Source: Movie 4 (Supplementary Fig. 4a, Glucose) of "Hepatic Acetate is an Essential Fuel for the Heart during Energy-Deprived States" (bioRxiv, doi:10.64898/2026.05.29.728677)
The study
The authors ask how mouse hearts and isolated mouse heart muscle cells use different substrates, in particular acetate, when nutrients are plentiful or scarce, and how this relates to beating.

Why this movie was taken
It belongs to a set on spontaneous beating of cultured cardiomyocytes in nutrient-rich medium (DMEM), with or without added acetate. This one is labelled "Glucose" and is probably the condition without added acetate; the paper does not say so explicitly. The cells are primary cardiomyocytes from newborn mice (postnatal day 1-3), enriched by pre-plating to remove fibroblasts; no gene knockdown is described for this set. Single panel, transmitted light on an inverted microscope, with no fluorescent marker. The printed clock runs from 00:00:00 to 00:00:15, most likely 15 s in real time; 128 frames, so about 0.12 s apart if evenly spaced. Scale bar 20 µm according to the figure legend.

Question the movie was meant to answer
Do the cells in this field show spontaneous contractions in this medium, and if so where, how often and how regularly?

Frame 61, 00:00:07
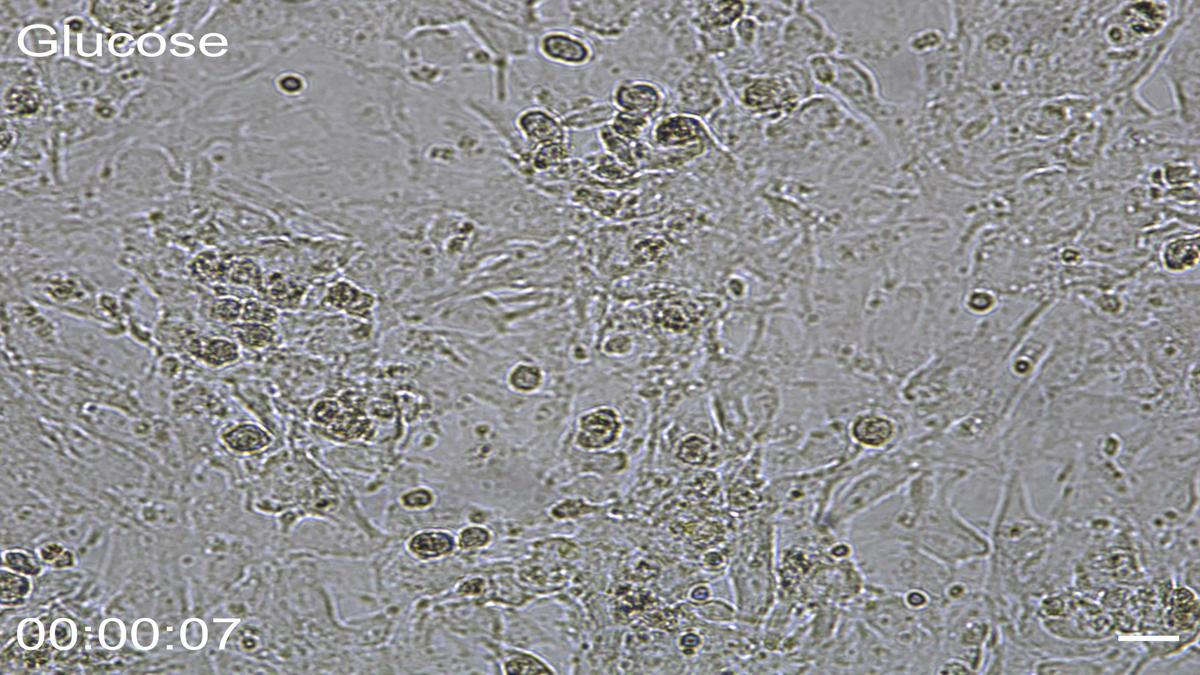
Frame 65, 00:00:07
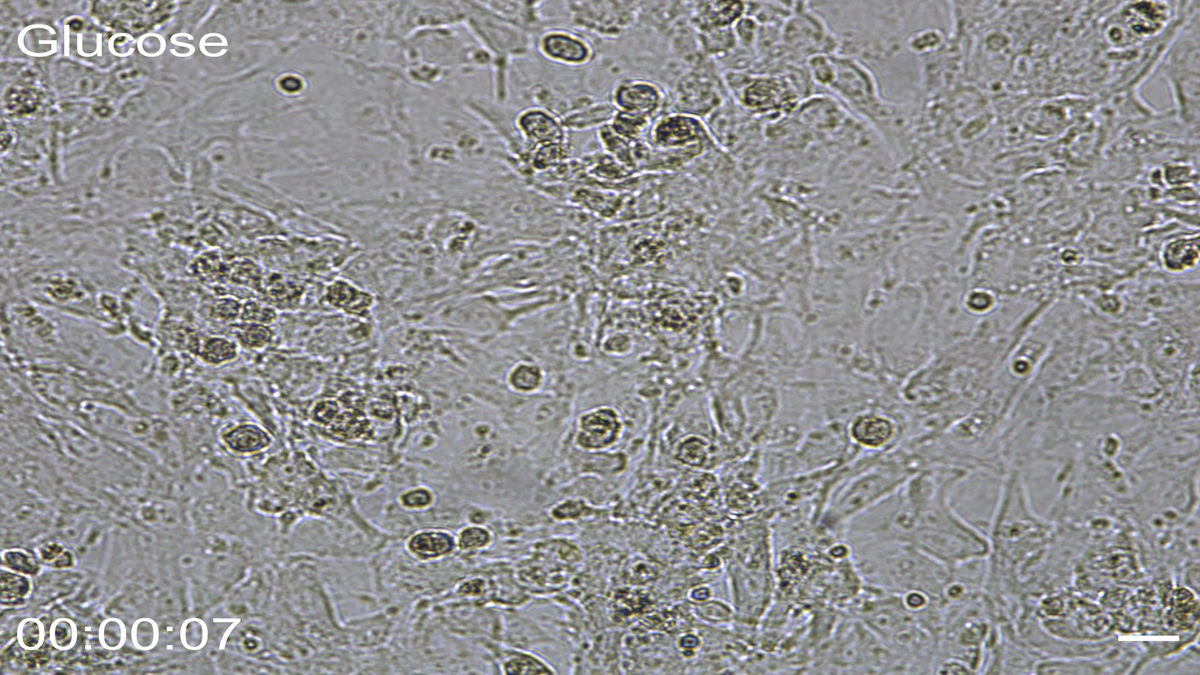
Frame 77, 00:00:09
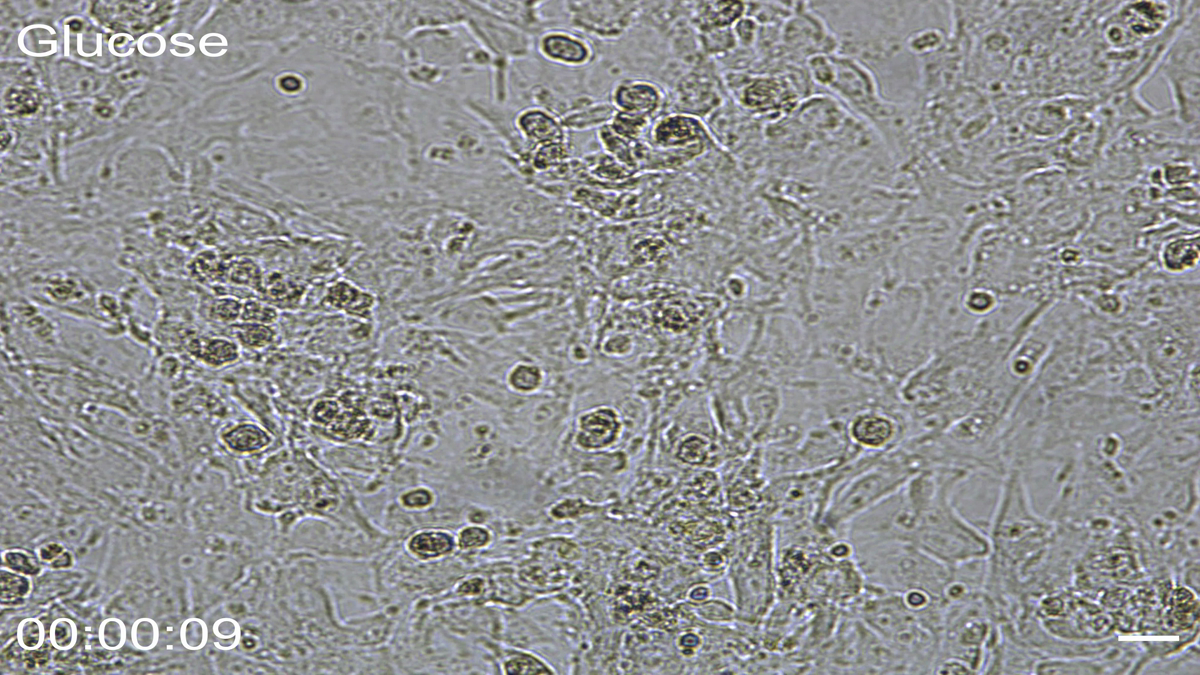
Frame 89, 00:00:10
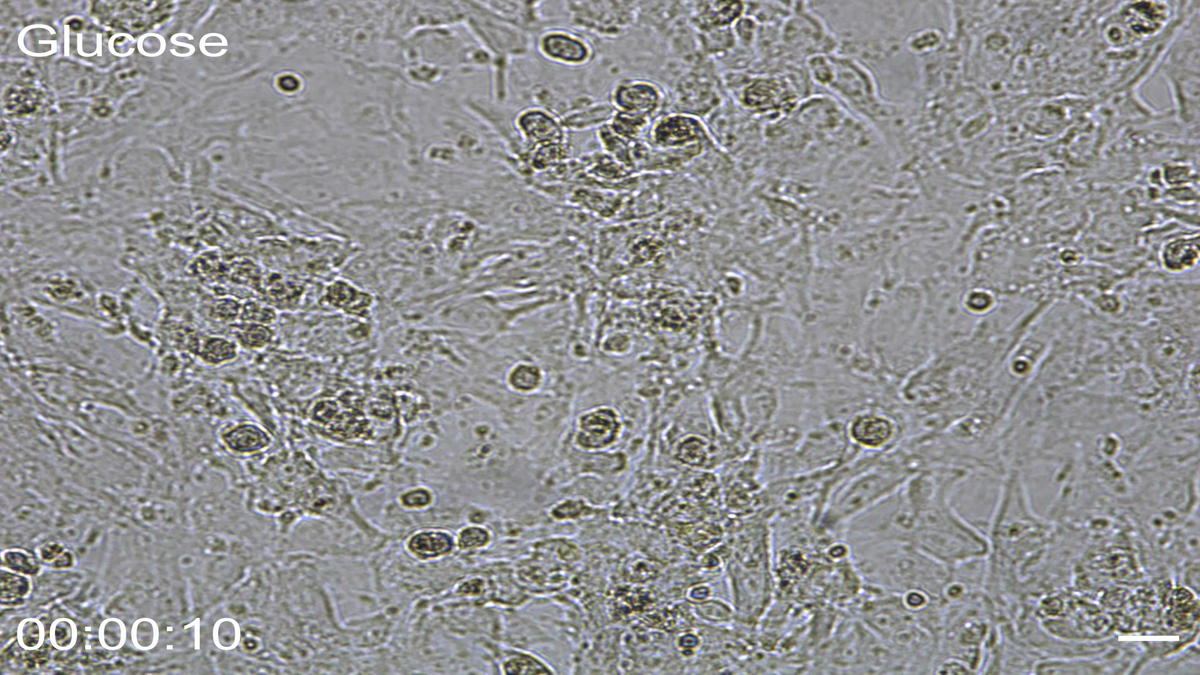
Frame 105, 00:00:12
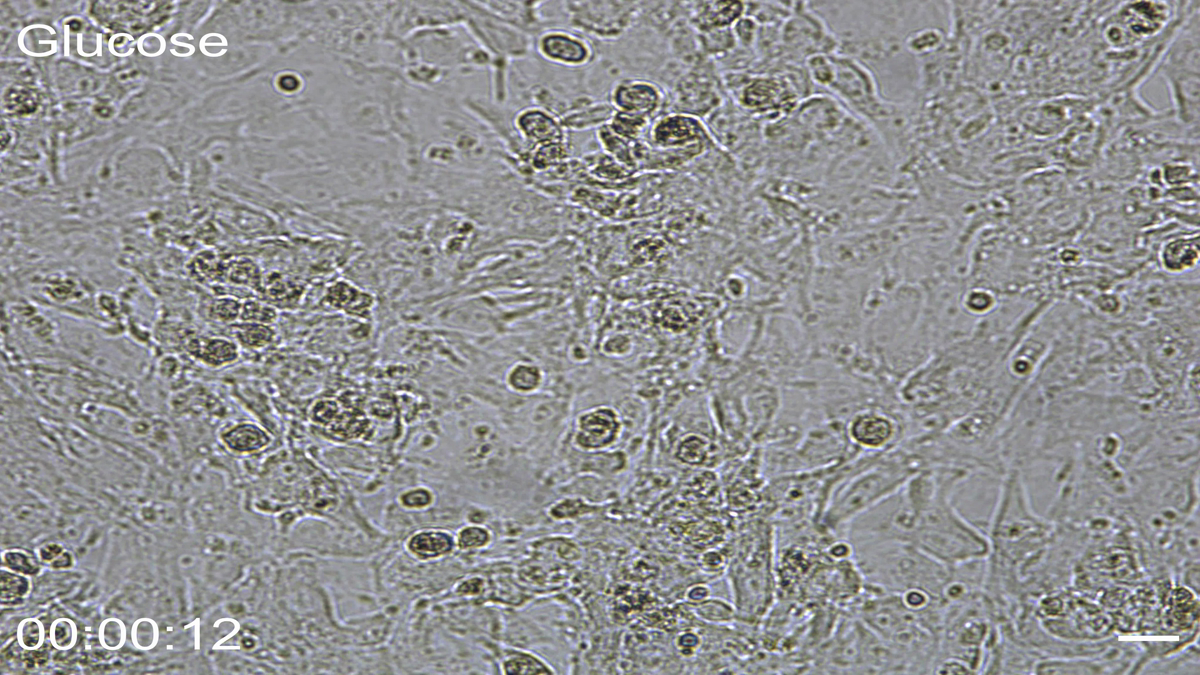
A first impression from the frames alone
One full beat stands between two half-second rests, as if alternate beats were dropped. Seen: the layer rests for about half a second, gives one full contraction at frame 89, and rests again for about half a second, whereas run intervals are 0.25-0.35 s. These two intervals are roughly double the run interval. Inference: a pacing source may have kept firing while every second impulse failed to enter or excite this field (2:1 entrance or exit block). The earlier rest of about 1 s could be several missed beats. A pacing cell that slows, or a change of pacing site, would give intervals unrelated to the run interval. Known: runs, pauses and switching origins occur in other mouse heart cultures (PMC9541716). At 0.12 s sampling, one interval is only two or three frames, so the doubling is suggestive only.

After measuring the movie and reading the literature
Skipped heartbeats are probably missed by the camera
A heart-cell sheet that seems to rest twice around one beat shows small signs of further beats in both rests, most likely because the movie has too few and unevenly timed pictures, although some true irregularity cannot be excluded.

First, what failed or could not be run. No original timestamps exist, so missing pictures are inferred. A strict test for periodic timing jumps was not significant in this movie (p=0.25) and was significant in only one of four others. The movie also has more irregularity than periodic frame loss produces.

The visible part of the observation holds: the left island is relaxed in frames 84-88, fully contracted at 89 and relaxed in 90-93. The rests are not empty, however. From successive snapshots a beat appears to cross the field in order: right side first, then the upper cluster and left island, then the bottom centre, with the bottom-left corner relaxing last. Three of the five frames before the beat (84, 86, 88) carry the opening pattern. After it, frame 91 shows a weak opening and frame 92 the closing pattern, 11 robust SD above quiet frames in the bottom centre. The simplest reading is that one whole beat passed between pictures 91 and 92. The earlier one-second rest also contains openings, at 22, 24 and 28.

Uneven or too sparse sampling is my best explanation. A phase model finds 42 jumps in this movie; evenly sampled synthetic beats give 0-8 and simulated missing pictures 27-30. Jump positions picked by eye from model output recur every 4.5-5 frames in this movie and in three others, but that selection weakens the result. The printed clock changes at practically the same frame numbers in three movies, so it cannot prove even capture.

Counts also speak for a rival. Of 13 onset-like frames, six lead to a large contraction and seven to nothing. Frames 67 and 86 look alike, yet only 67 leads to a beat. Look-alike states diverge in 36% of pairs here but 10-17% in the four other movies. Either more pictures are missing here, or some activations really die inside the sheet, or the rhythm is irregular. A regular beat with missing pictures leaves at most four quiet frames in simulation, while the movie has five and eight.

Strict 2:1 block is not supported: activity reaches the upper cluster within the field during the rest, the second interval is best explained by an unseen beat, and two intervals cannot show doubling at this sampling.

The paper plots only mean rates and, in the text searched, gives no frame rate or intervals. Pauses and edge origins are already known in mouse cultures (PMC9541716). What remains is a caution: beat intervals should not be read from this movie without its timestamps.

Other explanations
A. Aborted activation: activity enters from the right, partly moves the upper cluster and dies before the islands contract. For: 7 of 13 onset-like frames lead to nothing; matched pair 67/86; more divergence here than in four other movies. Against: failures tend to lie within one frame of the fitted missing-frame grid (5 of 7, versus 1 of 6 successes; post hoc, small numbers, about two thirds expected by chance); frame 92 shows a beat tail in a rest. About 25%.
B. Strict 2:1 entrance or exit block. For: leading-edge activity during rests. Against: activity reaches the upper and faintly the left island; the second interval is better explained by a hidden beat; two intervals cannot show a multiple at this sampling. About 5%; overlaps A.
C. True slowing or pause. For: frames 25-27 fully relaxed, 5- and 8-frame quiet runs exceed the simulated 4. Against: onsets at 22, 24, 84, 86, 88. About 20-25%, as part of 20-29 or 83-89.
D. Drift, focus, duplicates. Against: smooth drift under 3 px, corrected; no identical neighbours (minimum mean difference 1.44).

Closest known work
PMC9541716 (opened): mouse ventricular cultures on electrode arrays; irregular intervals, short-interval runs, long pauses, edge origin that switches. Same: irregular beating and edge onset. Differs: electrical recording; in the passages read, no 2:1 block or missing-frame problem. Not opened, abstracts only: PMC5644204 (arrhythmia in rat co-cultures), PMC11604727 (group beating and Wenckebach terminology). Aliasing of a periodic motion by slow sampling is established knowledge; one search found no paper on it in heart-cell video. Left as new: nothing biological that is shown; only a caution about this movie.

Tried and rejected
Raw differences and PCA: mix drift and phase. Evenly sampled near-regular beat: rejected (at most 2 quiet frames; 0-8 jumps against 42). Strict jump periodicity: not significant in main (p=0.25) nor in 3 of 4 others. Shared absolute grid between movies: 1 of 5 comparisons below 0.05, uncorrected (Movie 6 v 5, 0.02); main v 5 0.10, main v 1 0.25. Fixed grid in Movies 1 and 6: worse than equal steps. Purely periodic frame loss: gives 27-30 jumps with R 0.72-0.92, real 42 with R 0.34, so it is incomplete. Eye inspection of crops did not resolve the small motions. Movie 5 phase direction and rate remain ambiguous.

